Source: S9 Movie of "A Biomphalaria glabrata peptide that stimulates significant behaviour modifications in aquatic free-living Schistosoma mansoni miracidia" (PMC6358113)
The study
The authors collect water conditioned by the freshwater snail Biomphalaria glabrata, an intermediate host of the blood fluke S. mansoni, fractionate it, identify peptides in it by mass spectrometry, and test synthetic versions on miracidia, the free-swimming aquatic larvae that infect the snail.

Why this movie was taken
It is a later observation from the test of one synthetic 13-residue peptide, P12. Miracidia (Puerto Rican strain, used about 2 h after hatching) were in spring water in a Petri dish; 2 µl of test solution was added at the centre. The printed label gives P12 at 7.42 µM and 30 min after addition. Single panel, transmitted light on an inverted microscope, no fluorescent marker. The label is fixed, not a running clock. The camera is stated to record 25 frames per second and the movie to play at 2x speed; the real time between file frames is not stated. There is no scale bar, and the magnification of this movie is not given.

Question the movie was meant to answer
What are the movement and behaviour of miracidia 30 min after P12 is added?

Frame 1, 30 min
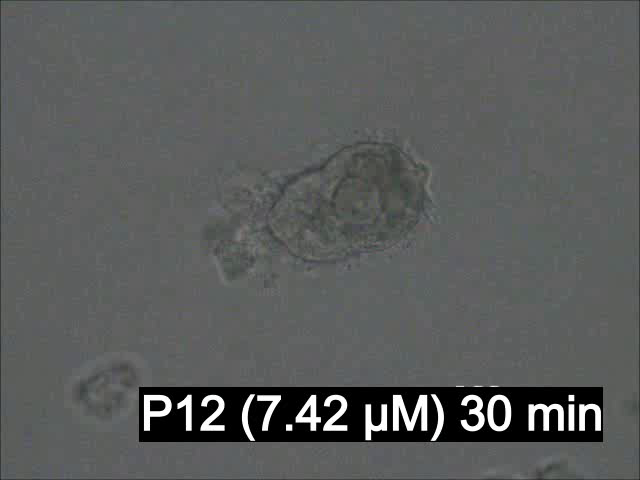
The subject is a *Schistosoma mansoni* miracidium, a non-feeding larva that swims on glycogen reserves and must find a snail within hours. Known anatomy includes ciliated epidermal plates separated by narrow ridges, a muscle layer beneath them, a neural mass, secretory glands opening at the anterior papilla, flame cells, and the germinal cells that later found the sporocyst generation. Normally, ciliary beating drives a slender larva quickly through water, while muscles bend and shorten it to steer. Snail-derived molecules alter speed and turning, and the experiment asks whether P12 alone still affects this behaviour after 30 min.

Here the larva is short and plump, with a shallow waist, rather than streamlined, so its body wall is probably contracted or its tissues swollen. A fine fringe around much of the body suggests that cilia remain, but one frame cannot show whether they beat. Granular clumps lie against the narrower end; they could be shed ciliated plates, gland secretion, leaked tissue or adhering debris. Plate shedding accompanies transformation into a sporocyst, normally after snail entry, but damage could look similar. Dense rounded material fills the broader end, and a small projection there may be the papilla, though the body axis is uncertain. Without a control, the frame cannot attribute this state to P12.

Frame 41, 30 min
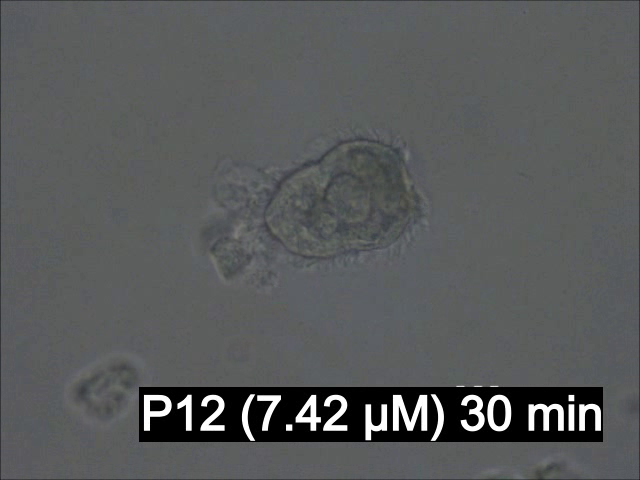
The larva is alive but not swimming. Its broad end keeps changing appearance: the small projection sinks into a smooth dome, swells back as a pale-rimmed knob, then fades as this end looks flat with a shallow dent, while the dense rounded tissue shifts slightly toward the narrow end. Muscle working against the fluid-filled, deformable body could do this. The larva could instead be tipping this end out of the focal plane, since the outline shortens by about a twentieth in the dome with almost no broadening. Either way the projection is probably the anterior papilla.

Cilia are retained over much of the surface and now resolve as separate hairs, although the first frame was blurred by compression. Those around the broad end change position from frame to frame even while the dome is held, so some are probably active, whereas those beside the narrow end hardly move. Their beat cannot be resolved, and it brings no headway. The narrow end and its clumps slide forward and back together by about a twentieth of body length while loose debris stays still, so the clumps are probably stuck to the larva rather than anchoring it firmly. Whether P12 caused this remains untested here.

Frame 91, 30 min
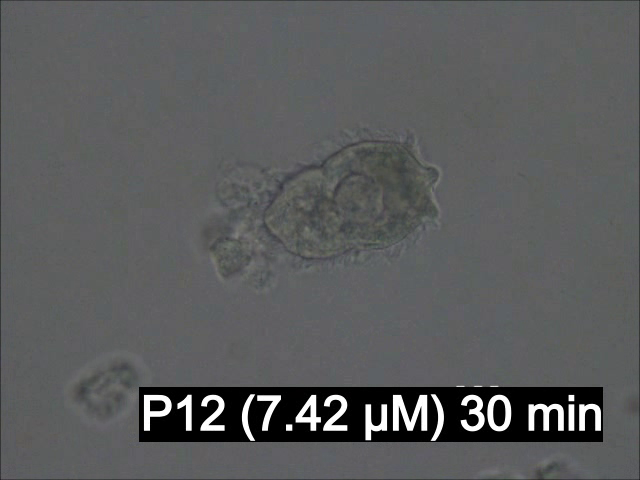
The larva brings its papilla back into view without getting anywhere, probably by swinging its front end across the focal plane. From the flattened state a bright, dark-edged bead appears, dims to a faint circle, and becomes a dark-centred knob with a pale rim. Its outer edge keeps advancing throughout and never draws back, while loose debris stays equally sharp. This reversal of contrast is what a transparent knob shows when it passes through focus, so the brief dimming is unlikely to be a withdrawal.

The outline lengthens by roughly a tenth, the broad half narrows by about a twentieth, and the dense tissue shifts toward the broad end. Tipping back toward the focal plane would lengthen the outline, but the narrowing suggests that circular muscle also squeezes the body longer.

The end now has two corners with a shallow hollow between them, and the knob is one of the corners. That makes my reading of the knob as the whole papilla less secure: part of a tilted apical end could look the same. The narrow end and clumps drift by only a few percent, and cilia still flicker around the broad end without moving the larva forward.

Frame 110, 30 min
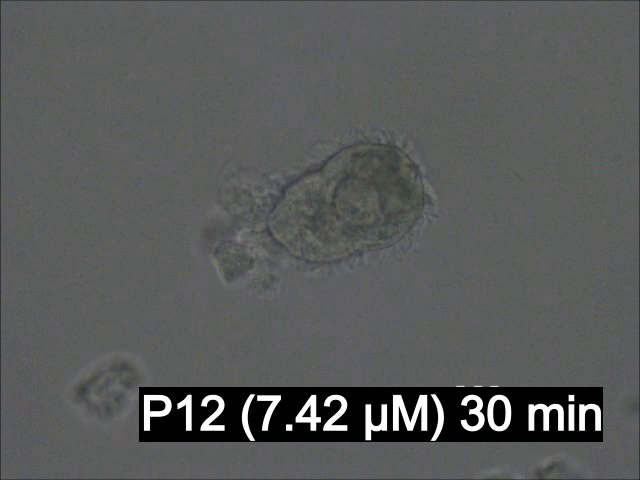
The larva loses its extended outline as the knob and second corner, held for most of the interval, shrink together late on and leave a smooth dome. The outline shortens by roughly a tenth, about undoing the earlier lengthening, yet it does not widen and its area falls by several percent. A body of nearly constant volume that truly shortened should broaden, so the front end has more probably tipped out of the focal plane again, although longitudinal muscle could have shortened it while it bulged in depth. A faint cap lying outside the dome fits a papilla that is still out but unfocused.

Dark tissue gathers behind the dome, while the rounded mass and the waist hardly move. The narrow end and its clumps slide together by about 3% of body length, mostly sideways, so the whole larva shifts a little with the change. Cilia fringe the dome too, and still the larva does not travel. The movement shows a living, active larva at 30 min without effective swimming; it does not show that P12 is the cause.

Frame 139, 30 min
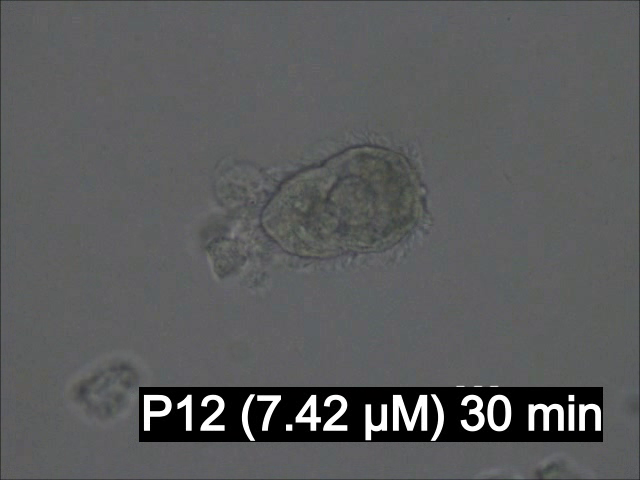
The larva swings its front end through another cycle after a pause. While the broad end stays domed, cilia around it flick from frame to frame although the body is nearly still, so their movement is not simply carried by the body. A pale-rimmed cap then emerges outside the darker dome, the end behind it flattens obliquely, and the outline lengthens by about a tenth. The pale rim next fades, and a small bright bead takes its place nearer the middle of the apical face as the outline shortens again. This is the earlier change from bright bead to pale-rimmed knob in reverse, so the papilla has probably passed through focus the other way rather than mostly sinking in. Uneven longitudinal contraction, ciliary thrust or both could tip the larva.

Late in the interval, the narrow end and its clumps shift together by about 4% of body length, away from the broad end, while separate debris stays still. This again suggests attachment of the clumps to the larva rather than firm anchorage to the dish, although the load could still add drag. Cilia persist, but this small displacement is not sustained swimming.

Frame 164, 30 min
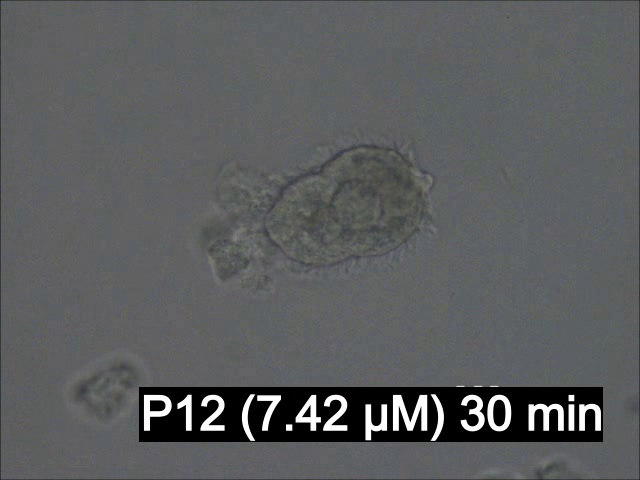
The larva tips its front end further and then swings it back, without swimming. The bright bead shrinks and is lost as the broad end becomes evenly rounded and the outline shortens by about a twentieth. A bright bead then reappears near the middle of the apical face and grows into a knob as it moves out to one corner, restoring the length. The broad half looks about a twentieth wider in the shortened state than in the last extension, so real longitudinal contraction may add to the change of viewing angle.

While the knob is hidden, a pale, block-like patch lies just inside the broad end, and it fades as the knob emerges. It may be the apical face seen more nearly end-on, although apical tissue folded inward or gland contents could look similar. The knob appears bare between ciliary tufts, and the known papilla lacks cilia [PMC3040701], which strengthens that identification.

The rounded internal mass moves back and returns, ending in the same place relative to the narrow end. The narrow end and clumps move with it, as expected if the whole larva rocks slightly.

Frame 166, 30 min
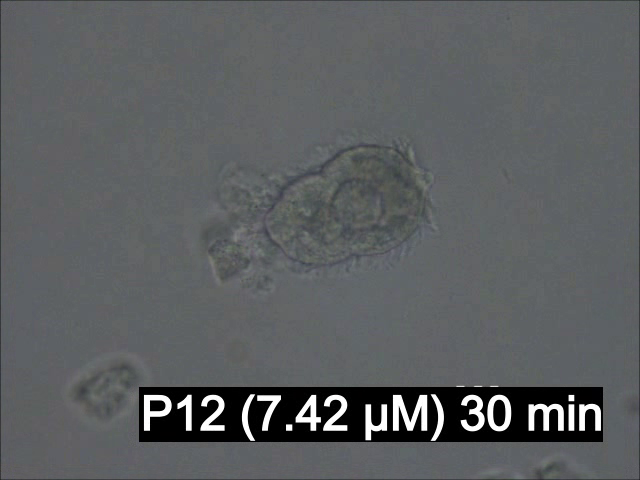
The larva keeps its papilla-like knob out while the knob's bright centre fades. Its rounded outline stays in place and its outer edge does not draw back, and the body keeps its length, waist and place beside the clumps. The knob is therefore probably drifting through the focal plane as the front end tips slightly, as in the earlier change from bright bead to pale-rimmed knob, rather than being pulled in by apical muscle.

The ciliary tufts on either side stand out further and point differently. Cilia around this end also changed position earlier while the body was held still, so the tufts may be moving by themselves as well as being carried by the tilt; two frames cannot show a beat. The rounded internal mass keeps its position. The larva still gains no ground.

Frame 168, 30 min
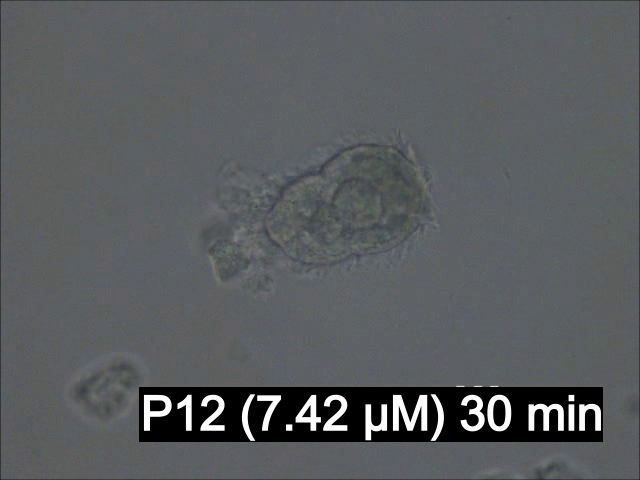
The larva still has its papilla out, now seen as a faint, small circle with a darkening centre at the same place between the two ciliary tufts. Its outer edge has not retreated, and body length, waist and clumps stay essentially unchanged. The knob has lost contrast rather than height, which is what a transparent bump does as it crosses the plane of focus, so muscle retraction is not needed to explain it.

With the bump so faint, the broad end looks obliquely flat and the tissue behind it slightly darker. That appearance probably comes from the changing tilt of the front end, together with a small overall change in image quality. Cilia still line the body, but there is no sign that swimming is recovering.

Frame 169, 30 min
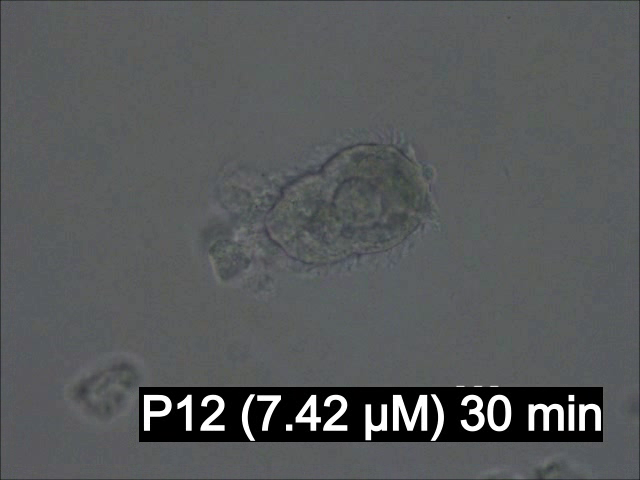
The larva's papilla becomes easy to see again, as a small rounded bead with a dark centre and a paler rim at the same spot between the two ciliary tufts. Its edge lies almost where it did while the bump was faint, so the papilla has probably moved clear of the focal plane on the other side rather than being newly pushed out. Its contrast is now the reverse of the bright-centred knob seen shortly before, as expected for one transparent bump crossing focus.

The body keeps its length, waist and position beside the clumps, so only a slight tipping of the front end is needed. Its persistence with ordinary body contrast fits living apical tissue better than a drop of secretion, although an attached membrane bleb is not excluded. The neighbouring tuft lies at a slightly different angle. The larva still makes no headway.

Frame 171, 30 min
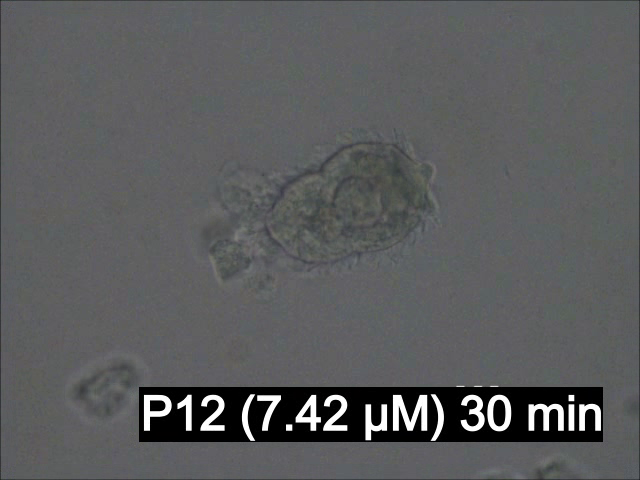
The larva keeps its papilla out, and the bead's outline opens into a broader, more angular knob with a pale rim. A pale edge now runs from the knob along the apical face toward the opposite ciliary tuft, so more of the soft apical surface has the same defocused look. Continued tipping of the front end would explain this while body length and the rounded internal mass hardly change; some extra bulging under internal pressure is also possible. The frame becomes crisper overall, so part of the sharper outline, including the slightly clearer waist, may be compression.

The broad, continuous base makes a free drop of gland secretion less likely and favours living apical tissue, probably the papilla, although a bleb still attached to the surface is not excluded. Cilia remain along the sides, and the clumps stay against the narrow end. The larva gains no ground.

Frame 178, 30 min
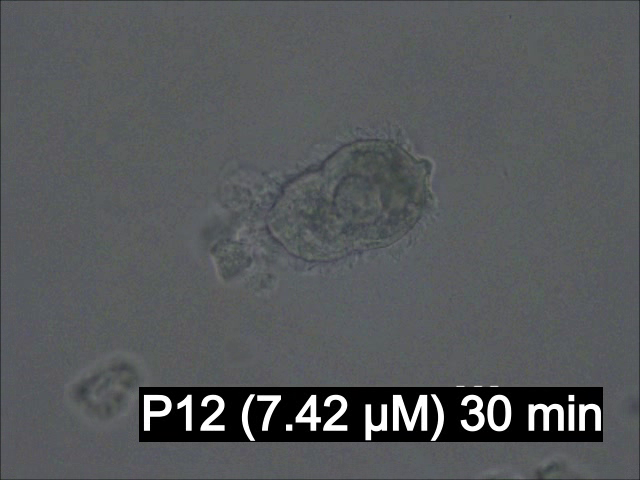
The larva holds its papilla out in much the same posture, and only the knob's appearance changes slightly. Its base blends more smoothly into the shoulder of the broad end, and its interior looks dark like the tissue behind it, completing the change from the bright-centred bead. A slightly further tilt is probably enough, although soft tissue filling the tip could add to the darkening. This continuity with the body weakens the bleb explanation a little further and favours a living apex, probably the papilla.

The waist looks slightly shallower on one side, perhaps because the muscle there has relaxed or the body has rolled a little, but the difference is close to the limit of image sharpness. Body length, the rounded internal mass and the clumps stay essentially in place. Cilia still fringe the body without producing headway, so the larva can hold a posture between movements but shows no recovery of swimming.

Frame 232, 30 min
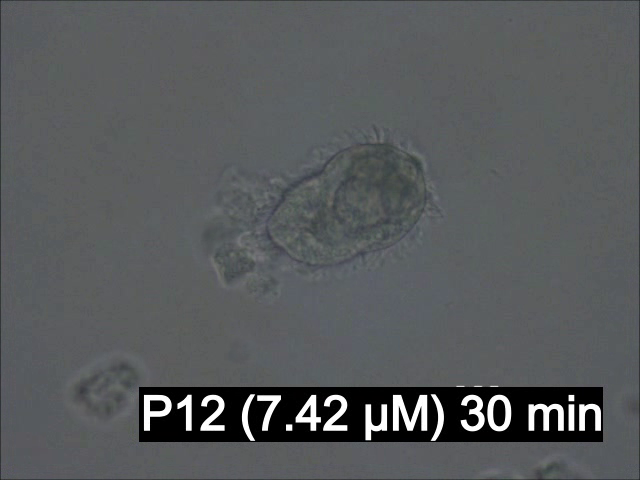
The larva rocks its front end away and back once, then tips it into the domed position. The pale-rimmed knob fades to a faint circle, becomes a bright bead as its edge moves back by several percent of body length, fades again, and returns as a pale-rimmed, angular knob further out. A circle can be followed through both fades, so the papilla is probably passing through focus each way rather than being drawn in and pushed out. Its lasting connection to the same spot still favours the papilla over a bleb or secretion drop.

The knob finally shrinks into a smooth, oblique dome as the outline shortens by about a tenth, again without broadening. The narrow end, its clumps and the rounded internal mass shift together by about 4% of body length, forward and sideways, and one clump loses sharpness. Such a joint movement fits rocking of the whole larva, with muscle shortening possible but not required. Cilia around the broad end keep changing position, but the larva makes no sustained headway.

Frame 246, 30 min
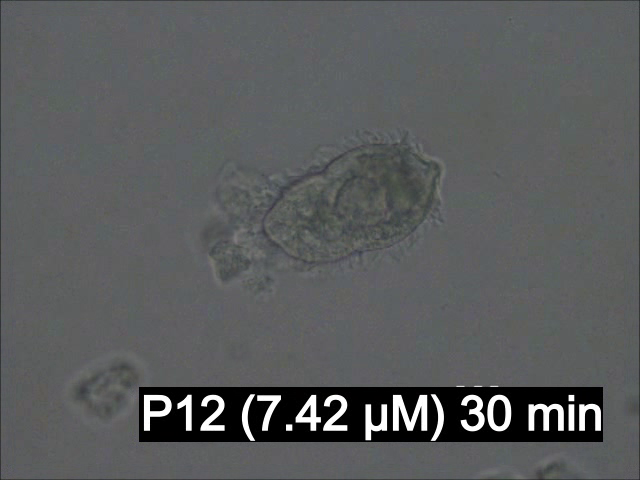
The larva swings its front end back out of the dome, probably lengthening its body at the same time. After a brief pause a pale-rimmed cap emerges, two corners rise with a hollow between them, and the knob at one corner grows into a blunt, angular tip. The outline lengthens by roughly a tenth and the broad half narrows by about 4%. Narrowing during lengthening supports circular muscle squeezing the body, but the outline's area also grows by about a twentieth, so part of the gain is probably the front end tipping back toward the focal plane.

The two-cornered stage recurs as the outline extends, so it is probably a regular view of the apical face and its margin, although an apex that unfolds could look similar. The ciliary tuft beside it swings forward, through its own movement, the tilt or both.

The narrow end and its clumps shift together slightly backward while loose debris stays put, again suggesting attachment to the larva. The advance of the apex is not swimming.

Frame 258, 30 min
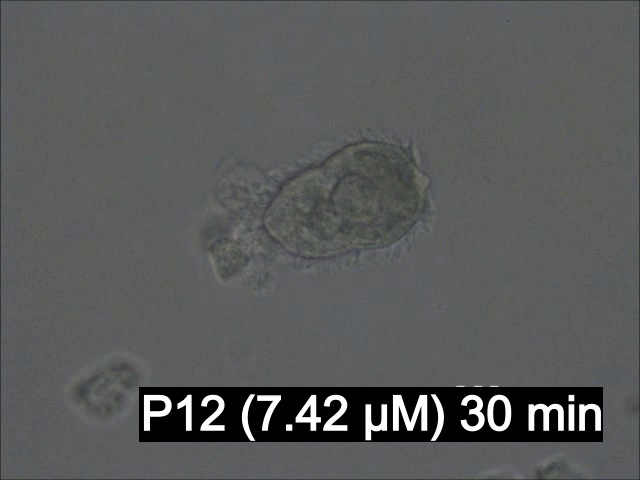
The larva swings its front end out of the extended posture, and the papilla changes from a pale-rimmed tip to a bright bead. The blunt tip is held for more than half the interval, then its rim fades and a bright bead appears nearer the middle of the apical face. The outline shortens by about 6%, and the broad half widens by about 4%, undoing its earlier slimming. Longitudinal muscle has probably contracted, but the switch in contrast and the bead's new position indicate that the front end has also tipped through focus, so a fresh protrusion from a short body need not be assumed.

The rounded internal mass shifts back toward the narrow end by about 3% of body length and its edge sharpens, as expected if the contents are displaced or seen from a new angle. The narrow end and clumps slide sideways together by nearly 3%. Cilia persist without producing headway.

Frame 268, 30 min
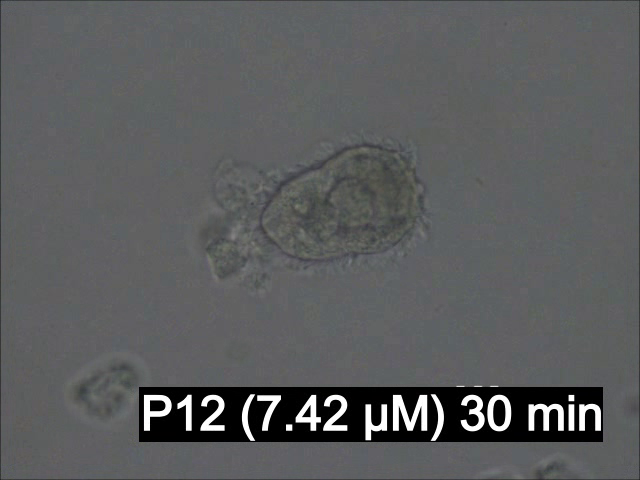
The larva tips its front end further, and the bright bead shrinks and is lost as the broad end comes to look nearly flat. The outline shortens by about a twentieth and the broad half widens slightly, so some longitudinal contraction is probable, but the papilla may simply be turned toward or away from the viewer rather than pulled in. The same flat-ended view followed the same change in earlier cycles.

As this happens, a small rounded structure becomes distinct in the narrow half, behind the larger rounded mass. A similar structure showed when the end last looked flat, so it is probably a fixed internal cell or fluid-filled space brought into focus by the tilt; its identity stays open.

The narrow end and its clumps again shift together slightly backward while loose debris stays put, further supporting attachment to the larva. Cilia still fringe the sides and apex, but the larva makes no headway.

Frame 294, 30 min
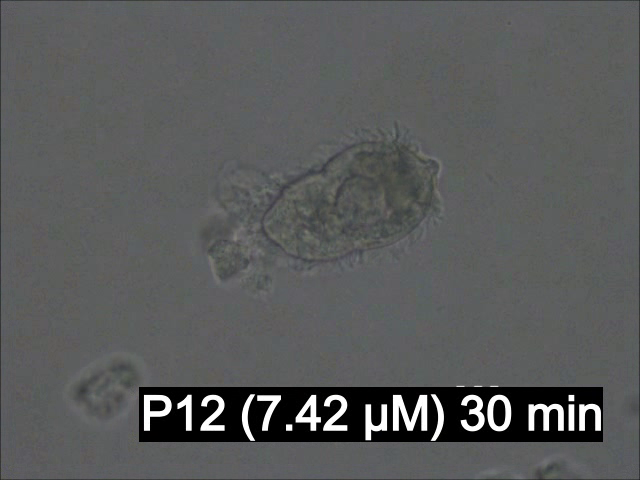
The larva swings its front end back from the flat view to full extension. A small bright bead appears on the apical face while the outline is still short, grows, dims to a faint circle, and continues outward as a pale-rimmed cap that ends as a blunt, angular corner. Its edge keeps advancing through the dim stage, so the papilla has probably crossed the focal plane again rather than sinking and rising. The outline lengthens by roughly a tenth while the broad half narrows by about 4%, so circular muscle probably lengthens the body as the tilt is undone.

The rounded internal mass shifts slightly toward the apex and dark tissue collects ahead of it, as expected if contents are pushed forward or seen from a different angle. The small rounded structure in the narrow half loses its distinctness, so its earlier appearance probably reflected focus rather than something newly formed.

Ciliary tufts near the apex splay outward. The narrow end and clumps shift by only about 2% of body length, so the apical advance is not swimming.

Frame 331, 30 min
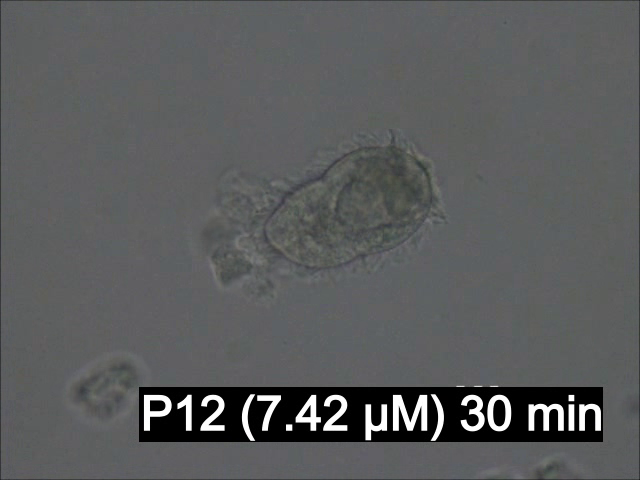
The larva holds its front end extended for most of this interval, then loses the knob quickly. The pale-rimmed knob first broadens into a blunt wedge, with the outline reaching its longest so far. In the last few frames it shrinks to a smooth dome and the outline shortens by nearly a tenth, with little broadening. Fast pull by longitudinal muscle could do this, but a quick tip of the front end out of focus fits the lack of broadening better; both may act.

While the knob is held, the ciliary tufts beside the apex change angle from one frame to the next although the surface beneath them is nearly still. Cilia at this end are therefore probably active themselves, whereas those beside the narrow end barely change. Their beat cannot be resolved at this frame rate.

The larva and its attached clumps also shift by about 4% of body length, mostly sideways, while loose debris stays still. Recoil, weak ciliary force or both could cause this, but it is not directed swimming.

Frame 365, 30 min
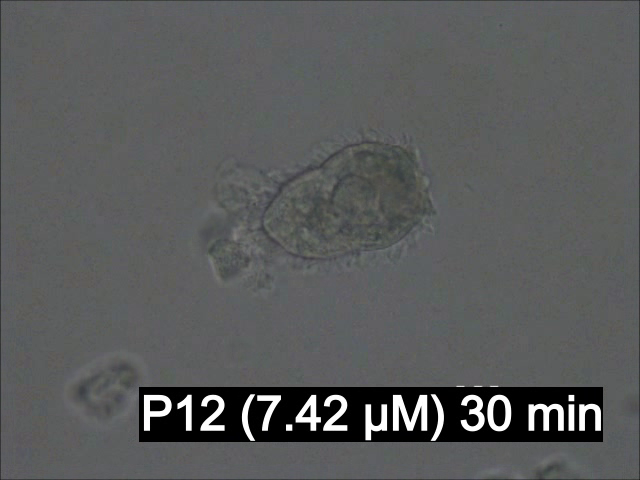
The larva runs another rocking cycle at its front end, then turns slightly. After a pause as a dome, a pale-rimmed cap emerges, two corners rise around a hollow, and one becomes a broad knob as the outline lengthens by about a tenth. The order is the same as in earlier extensions, which fits either a papilla repeatedly unfolding or, more simply, an apex repeatedly swinging into view.

Late in the interval the knob's pale rim fades, and within about two frames a faint bead appears nearer the middle of a nearly flat face, with a sharp corner on the opposite side. Because the bead takes over as the rim fades, the papilla has probably crossed focus and moved with the tilt rather than been pulled in. The broad end also swings a few degrees toward that corner, as uneven longitudinal contraction or a roll would cause, and the edge of the rounded internal mass clears.

The narrow end and attached clumps shift together by about a twentieth of body length while loose debris stays still. This undoes their earlier sideways shift, so it looks like part of the rocking, and the larva still does not swim away.

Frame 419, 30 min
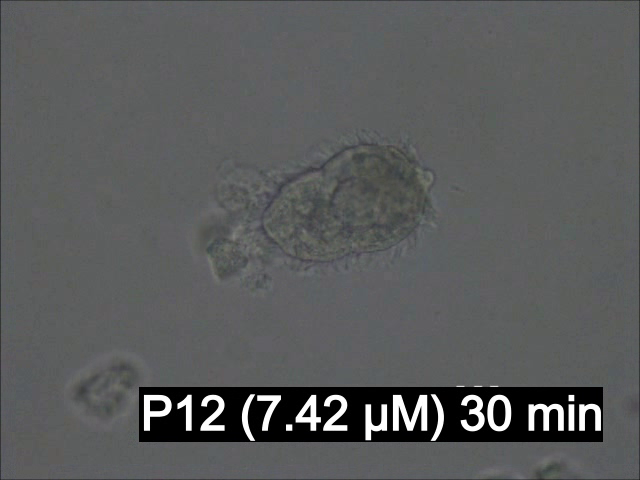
The larva rocks its front end out and back once without leaving its place. The bead brightens, dims to a faint circle, and becomes a broad, pale-rimmed knob as the outline lengthens by about a twentieth; a second corner and hollow form beside it. The sequence then reverses: the rim fades, a faint circle shows at nearly the same site, and a bright bead returns on a rounded end. Passing through the same stages in opposite order favours one papilla carried up and down through the focal plane, rather than separate protrusions and withdrawals. The sharp opposite corner does not persist, so it was probably a transient fold or tilted edge.

During the final bead stage, the waist cuts deeper on one side and only slightly on the other. Local circular muscle contraction could divide the fluid-filled body this way, although a slight roll could also sharpen one side. Cilia around the broad end still change position, but the larva does not swim.

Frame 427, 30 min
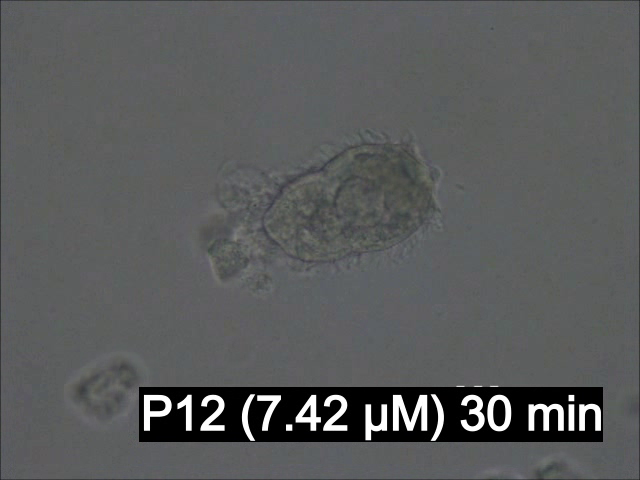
The larva keeps its papilla out as the front end swings forward once more. The bright bead becomes a clear circle, fades almost to nothing, and reappears as a pale-rimmed bump at nearly the same place, while its outer edge and the apical face end a few percent of body length further out. As in earlier cycles, the change from bright centre to pale rim is probably the papilla crossing the focal plane, so retraction by apical muscle is not needed. The end meanwhile changes from a dome to an oblique face with a corner at each side, which tipping and some elongation could both produce.

The waist becomes slightly shallower while the apex moves forward, so a tight waist is not needed to hold it out, although a small roll could also soften it. The ciliary tufts at both corners splay forward. The narrow end and its attached clumps stay in place, so this is again tipping or reshaping without swimming.

